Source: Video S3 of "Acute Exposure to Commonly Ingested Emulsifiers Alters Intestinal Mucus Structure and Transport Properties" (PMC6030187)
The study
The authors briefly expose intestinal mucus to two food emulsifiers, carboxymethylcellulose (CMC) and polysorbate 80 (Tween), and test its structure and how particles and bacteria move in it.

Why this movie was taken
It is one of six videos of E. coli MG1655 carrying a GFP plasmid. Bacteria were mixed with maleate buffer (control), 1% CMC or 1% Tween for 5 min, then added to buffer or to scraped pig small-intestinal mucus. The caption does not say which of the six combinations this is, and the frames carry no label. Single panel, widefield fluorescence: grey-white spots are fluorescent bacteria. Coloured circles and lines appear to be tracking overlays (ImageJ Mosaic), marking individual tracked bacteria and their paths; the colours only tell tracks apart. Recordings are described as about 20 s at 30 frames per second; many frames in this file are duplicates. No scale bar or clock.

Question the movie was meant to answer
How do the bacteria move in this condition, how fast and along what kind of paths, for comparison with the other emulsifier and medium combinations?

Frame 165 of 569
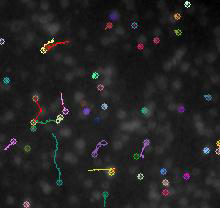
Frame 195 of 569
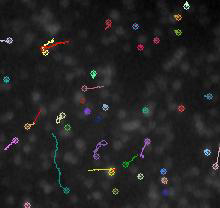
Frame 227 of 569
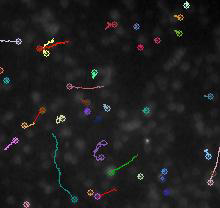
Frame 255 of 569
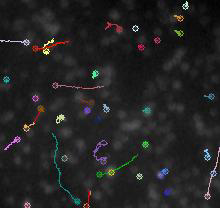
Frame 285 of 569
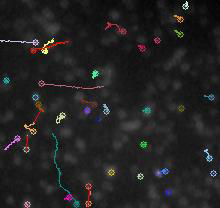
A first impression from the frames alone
A slow swimmer holds its heading more tightly than rotational diffusion in water should allow. Seen: over about 13.5 s this cell crosses about half the field on a line that deviates by only a few degrees until the last second. It shows no sharp turn and no circling. Known: a swimming E. coli in water has a rotational diffusion of roughly 0.06 rad²/s, so even a cell that never tumbles should wander by about 1 rad in this time. Near smooth glass it should curve. Inference: rare tumbles alone do not explain the line. Something may be suppressing rotation, such as a viscous polymer, confinement by a mesh or a groove-like path. The notes compared run length with tumble interval but not with the rotational limit.

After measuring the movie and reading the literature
One bacterium keeps an unusually straight course
One slow E. coli (1 of 8 long moving tracks in this movie) held an almost perfectly straight line for 13 seconds, longer than random turning in water should usually allow, but over the same distance faster cells in other movies are just as straight, and thickened fluid, an effect already described, is a likely but untested cause.

A bacterium enters at the left edge near frame 163 and swims right until the last frame. I re-detected its marker without using the drawn line. Over 13.5 s it goes 115 of 220 pixels with straightness 0.995, 2-s headings spread by 3.9 degrees, and speed 8-9.5 px/s. The marker can be followed through a crossing with two other tracks. Slow neighbours hardly drift and another swimmer moves the opposite way. The observation is real, for 1 of 8 long moving tracks; a second is straight for 7 s, and 5 of 8 are not straight.

Is it too straight for water? A simulated swimmer turning only by rotational diffusion at 0.06 rad2/s (established knowledge) matches this heading spread in 0.0005-0.0007 of runs and this straightness in 2 of 40,000. The reader chose the straightest track, so using the heading figure the fair chance is about 0.5% for this movie and 4% for all six (inference).

A result against the reading came from matching by distance instead of time. Over about 99 pixels, paths of straightness 0.99 or more occur in 2 of 2 tracks here, but also in 5 of 13 in S1, 4 of 19 in S5 and 2 of 4 in S6. In 5-s windows S1 and S6 are also as straight. So this cell is unusual in how long it holds its heading, not in how far. Part of that is that fast cells leave the view before 13 s. The straight windows in S1 and S6 were themselves unlikely under the simulation (0.01-0.02 each, without selection), so the water model may be too pessimistic.

The cause is untested. The movie is unlabelled; file order and speeds make CMC in buffer probable (inference). A thicker fluid that lowers speed and rotation together would give just this pattern, slow and straight in time, with ordinary straightness per distance (inference). Patteson and colleagues already showed straighter paths of this same strain in dilute CMC, though faster, and the source paper cites them. The source figures I viewed show bacterial speeds (Fig. 6), particle paths (Fig. 3) and still images (Fig. 2); the supplement document was not available. A longer cell or guidance by an unseen structure also remains possible.

The track is genuine, and its cause probably ordinary or already known. Unmarked recordings of labelled conditions with scale, cell length and non-tumbling cells would settle it.

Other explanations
1) Ordinary low-tumble cell plus chance and selection (28%): for, distance-matched straightness is common in S1, S5, S6, 5-s windows as straight in S1 and S6, focal plane selects in-plane paths, fast cells leave the view before 13 s; against, 1 in about 1,500-2,000 per track by heading SD, 1 in 20,000 by straightness. The 0.06 value is established knowledge, not measured here; these straight S1 and S6 windows also had chances of only 0.01-0.02 each, so the water model or its rate may be too pessimistic. 2) Longer cell or flagellar bundle (14%): for, cell length governs directional control; against, shape hidden under the marker, untested. 3) Channel, edge or surface guidance (10%): for, it shares about 15 px of line with the red track running the opposite way; against, no structure visible and the other straight swimmer lies elsewhere. 4) Stitched track, drift or passive carriage (3%): against, continuous ring, steady speed, slow markers nearly still, another swimmer going left.

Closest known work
Nearest: PMC4938119 (opened; Patteson et al. 2015): same strain MG1655; CMC at 10-500 ppm gives straighter paths, run time 0.9 to 3.5 s, effective D_R 5.6 to 0.7 rad2/s, less wobble. Same: straight, nearly tumble-free paths in CMC. Differs: their cells speed up, this one is slow; their D_R includes tumbles. Left as new: only a single 13-s path of this kind in an unlabelled mixture. PMC5435708 (opened): cell length and viscosity affect loss of heading during runs; notes Berg and Brown added polymer to reduce wobble and Brownian turning. PMC3329434 (opened): models tumbles as rotational diffusion, no polymer. PMC8333305 (not opened, abstract only): C. difficile motility depends on viscoelasticity.

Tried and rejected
Bulk drift (slow-marker drift 0.4 px/s); track swap at frames 312-364 (ring continuous); duplicated frames as cause (about one new image per 2.7 frames, rough; 1-2 s headings unaffected); interior brightness as proof of a cell (compression bleed). Claim that this movie is straighter than the others: holds by time, fails by distance. First detector run gave no output, replaced. My detector missed low-contrast tracks such as the red leftward one, so counts are of detected tracks.

